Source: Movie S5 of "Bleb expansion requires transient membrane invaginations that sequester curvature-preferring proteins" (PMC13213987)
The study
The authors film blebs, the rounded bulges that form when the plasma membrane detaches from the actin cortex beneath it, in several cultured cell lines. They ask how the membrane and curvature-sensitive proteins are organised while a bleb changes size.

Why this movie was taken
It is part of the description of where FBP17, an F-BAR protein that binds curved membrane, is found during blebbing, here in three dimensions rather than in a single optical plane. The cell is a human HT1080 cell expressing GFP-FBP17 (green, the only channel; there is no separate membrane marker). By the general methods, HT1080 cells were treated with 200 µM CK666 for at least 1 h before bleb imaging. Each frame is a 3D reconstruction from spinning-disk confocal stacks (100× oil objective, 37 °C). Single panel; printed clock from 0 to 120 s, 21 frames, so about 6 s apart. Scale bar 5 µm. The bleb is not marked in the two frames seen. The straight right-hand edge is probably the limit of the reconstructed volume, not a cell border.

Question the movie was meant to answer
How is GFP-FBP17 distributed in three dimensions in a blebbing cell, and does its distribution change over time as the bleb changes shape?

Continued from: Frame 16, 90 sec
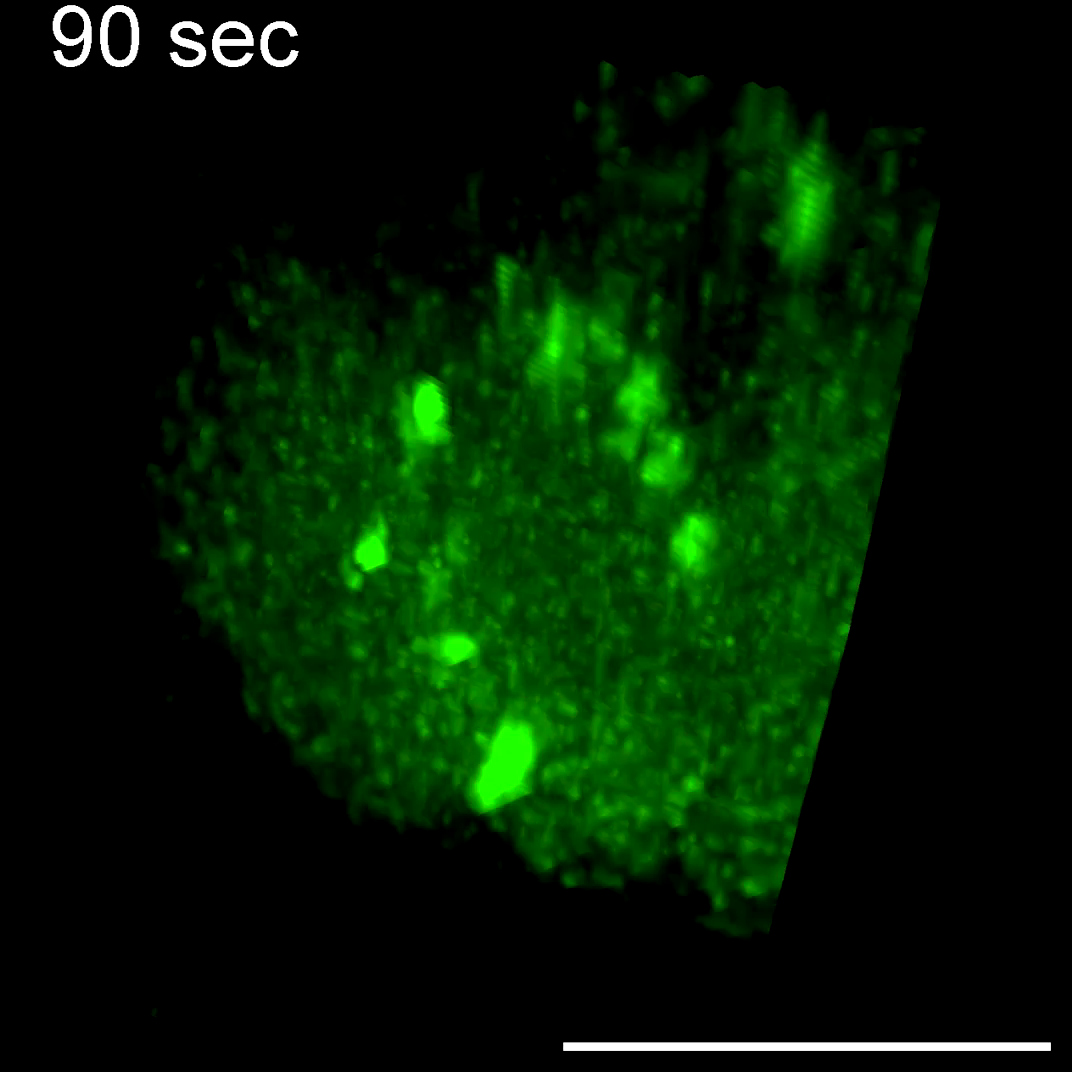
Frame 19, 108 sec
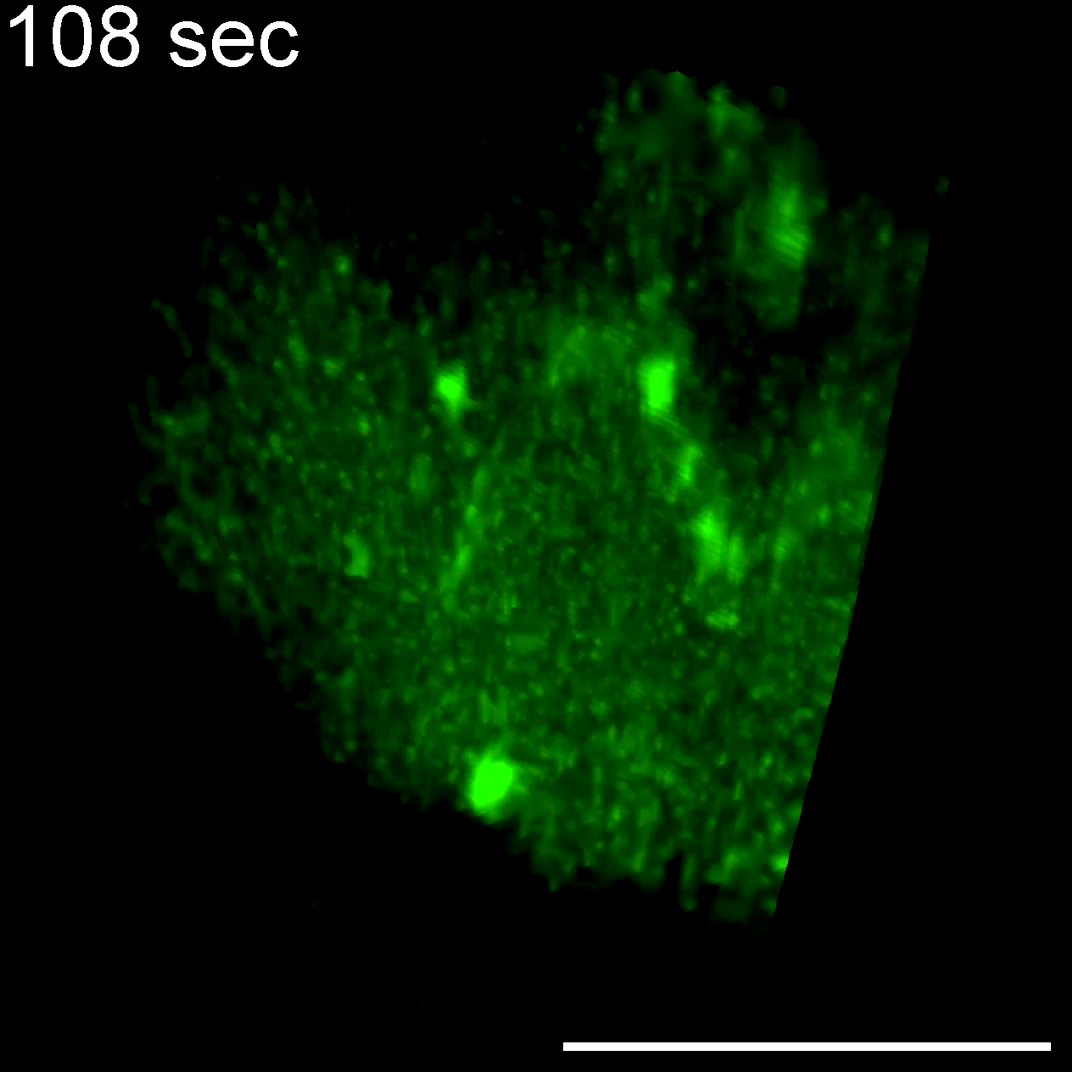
The bleb swings further toward its upper shoulder: its lower flank draws in by about another 0.5 µm while the shoulder extends by a similar amount. An indentation now sets the shoulder off from the rest of the cell surface, and a gap poor in FBP17 darkens between the upper neck bands and the cell body. A cortex pulling one flank as cytosol moves to the other could do this; so, in part, could tilting.

At the old neck, FBP17 does not simply drain away. The outer band brightens by 96 s and then lengthens, and one central fragment becomes bright and compact by 102 s, so by 108 s they form a beaded line, although the upper neck patch spreads and fades.

On the opposite arc, the newest spot disperses by 102 s, and its neighbour, steady since 66 s, nearly vanishes within 6 s after 102 s. A streak about 1 µm long appears, then thins, between the shoulder spot and the lower cluster, which finally shrinks. If these beads line the base, that side of the ring is now coming apart, perhaps as folds flatten where membrane reattaches to cortex; shallow folds on the dome forming and relaxing would look the same here.

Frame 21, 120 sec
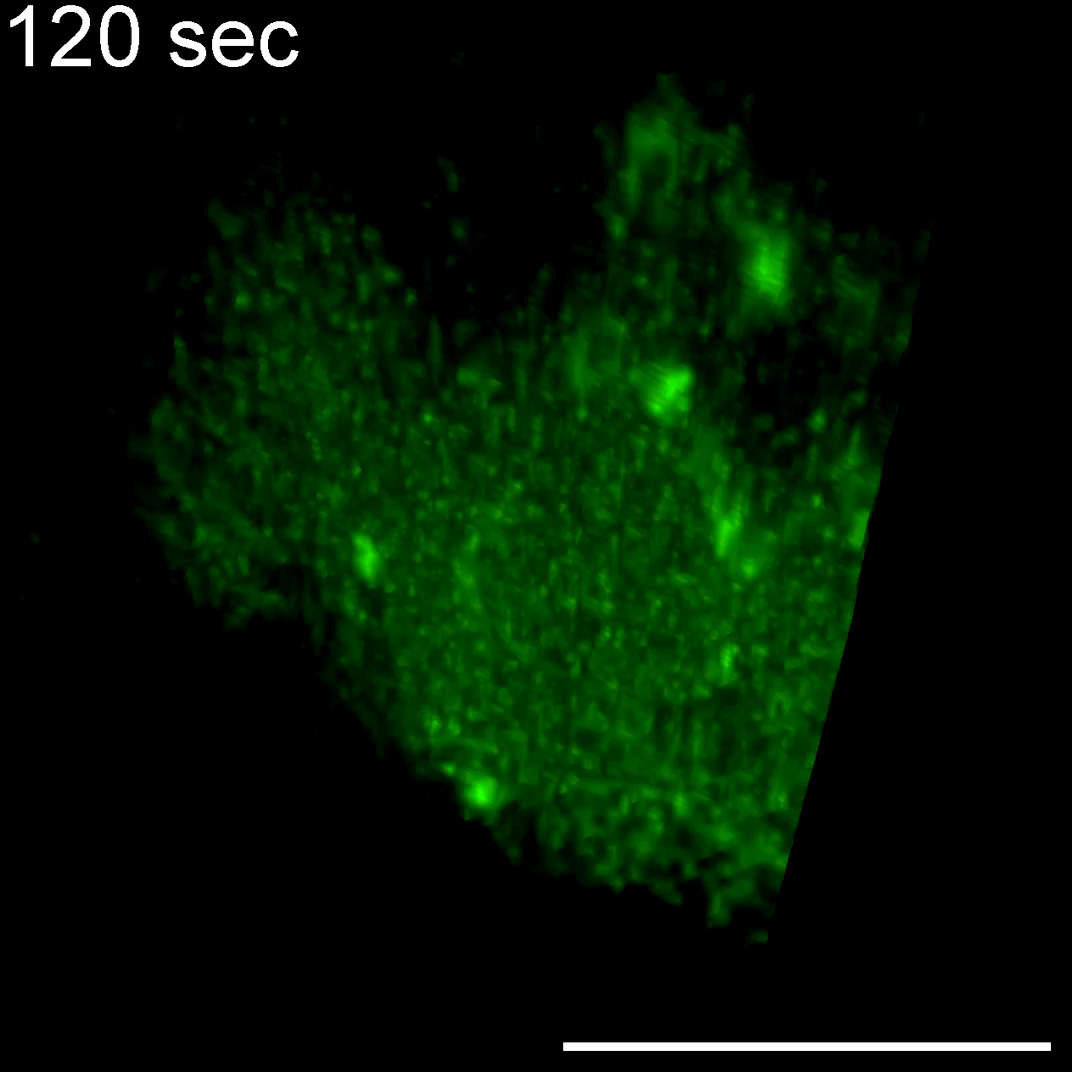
The bleb narrows to a smaller terminal lobe instead of retracting as a whole. Its lower flank draws in by about another 0.5 µm while the tip holds and the lobe's lower edge stays put or sags slightly, so a notch begins by 114 s and is clear at 120 s, opposite the indentation on the upper side. Tilting alone would not make such a notch; local pulling by a rebuilding cortex probably contributes.

FBP17 leaves most sites on both arcs: its bright assemblies drop by over half between 108 and 114 s, while the diffuse pool in the cell body does not. The shoulder spot fades within 6 s and is nearly gone by 120 s, the streak shortens and then disperses, and the lower cluster shrinks to a remnant. The nearly vanished spot between them brightens again, now about half a micrometre from the notch, consistent with FBP17 binding a crease there. At the old neck, the outer band thins, while the compact fragment dims and recovers.

Over two minutes, FBP17 marked the neck during inflation, then turned over bead by bead as the bleb slowly leaned and lost about half the projected area it had gained. Full retraction was not recorded, and folding still cannot be separated from piled-up membrane.

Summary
A blebbing cell lets pressurised cytosol push membrane off its cortex, exposing both a gently curved dome and sharply bent membrane at the neck. FBP17 assembles on narrow invaginations and tubules, so the dome itself should hold little of it. In this cell GFP-FBP17 was mostly punctate and diffuse at 0 s. As a bleb inflated to about 5 µm by 12 s, and a faint older lobe withdrew, FBP17 built bands across its neck, strongest near 24 s, after expansion stopped. The bands narrowed from 30 s, as the bleb's lower flank began to draw in, and later fragmented, with local re-brightening up to 108 s. From 42 s, compact sites appeared over the bleb; by 72–90 s they, the bands and one long-lived lower cluster traced a beaded ring, probably the bleb's base seen obliquely. The bleb shrank slowly and one-sidedly: its lower flank drew in by over 2 µm, its upper shoulder extended, and a notch bounded a smaller lobe by 120 s. Probably falling tension and a rebuilding cortex create and flatten folds locally; neither was measured.

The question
The movie answers in good part. FBP17 is uneven in three dimensions: it concentrates at the neck in a broken arc during and just after inflation (6–24 s), later as beads on a ring about 4.2 by 3 µm (90 s), while most of the dome stays finely punctate. It changes with bleb shape: neck FBP17 rises with expansion and falls from 30 s as slow draw-in sets in, though each bead keeps its own timing and only weak remnants are left at 120 s. The same authors' single-plane films of HT1080 blebs agree, with FBP17 lining the base during expansion and fading as the bleb retracts. This movie does not show what structure FBP17 marks; their electron microscopy of another cell line (Ba/F3) shows tubular membrane invaginations at the bleb base, which favours invaginations over piled-up membrane. Saturation, a single viewing angle that leaves depth unresolved, one bleb and incomplete retraction limit it.

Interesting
First, the outer neck band moves almost 2 µm between 24 and 90 s, in step with the advancing upper shoulder, while the lower cluster shifts only about a quarter of a micrometre. The bleb may be travelling sideways, membrane peeling from the cortex on its upper side and reattaching on its lower, though tilting or successive assembly at new sites could look similar. Sure of the shift, unsure of the cause. Test: image membrane, ezrin and F-actin together in 3D.

Second, lifetimes differ widely: the lower cluster persists from 18 s to the end, shrinking late; the outer band also lasts through most of the movie; a compact spot holds from 66 to 102 s; others last 6–20 s. Persistence need not mean frozen protein. In the authors' photobleaching film of HT1080, FBP17 at one base site recovered most of its brightness within about 6 s, while caveolin-1 stayed largely bleached. Long-lived beads may thus be stable folds with exchanging FBP17. Fairly sure of the lifetimes. Test: photobleach long- and short-lived beads, with correlative electron microscopy.

Third, an FBP17 spot sits close to where the notch later forms, steady from 66 to 102 s, nearly lost at 108 s and bright again at 120 s. It might mark or help form the lobe's neck; chance is possible. Low confidence. Test: many blebs, with FBP17 depletion or F-BAR mutants.

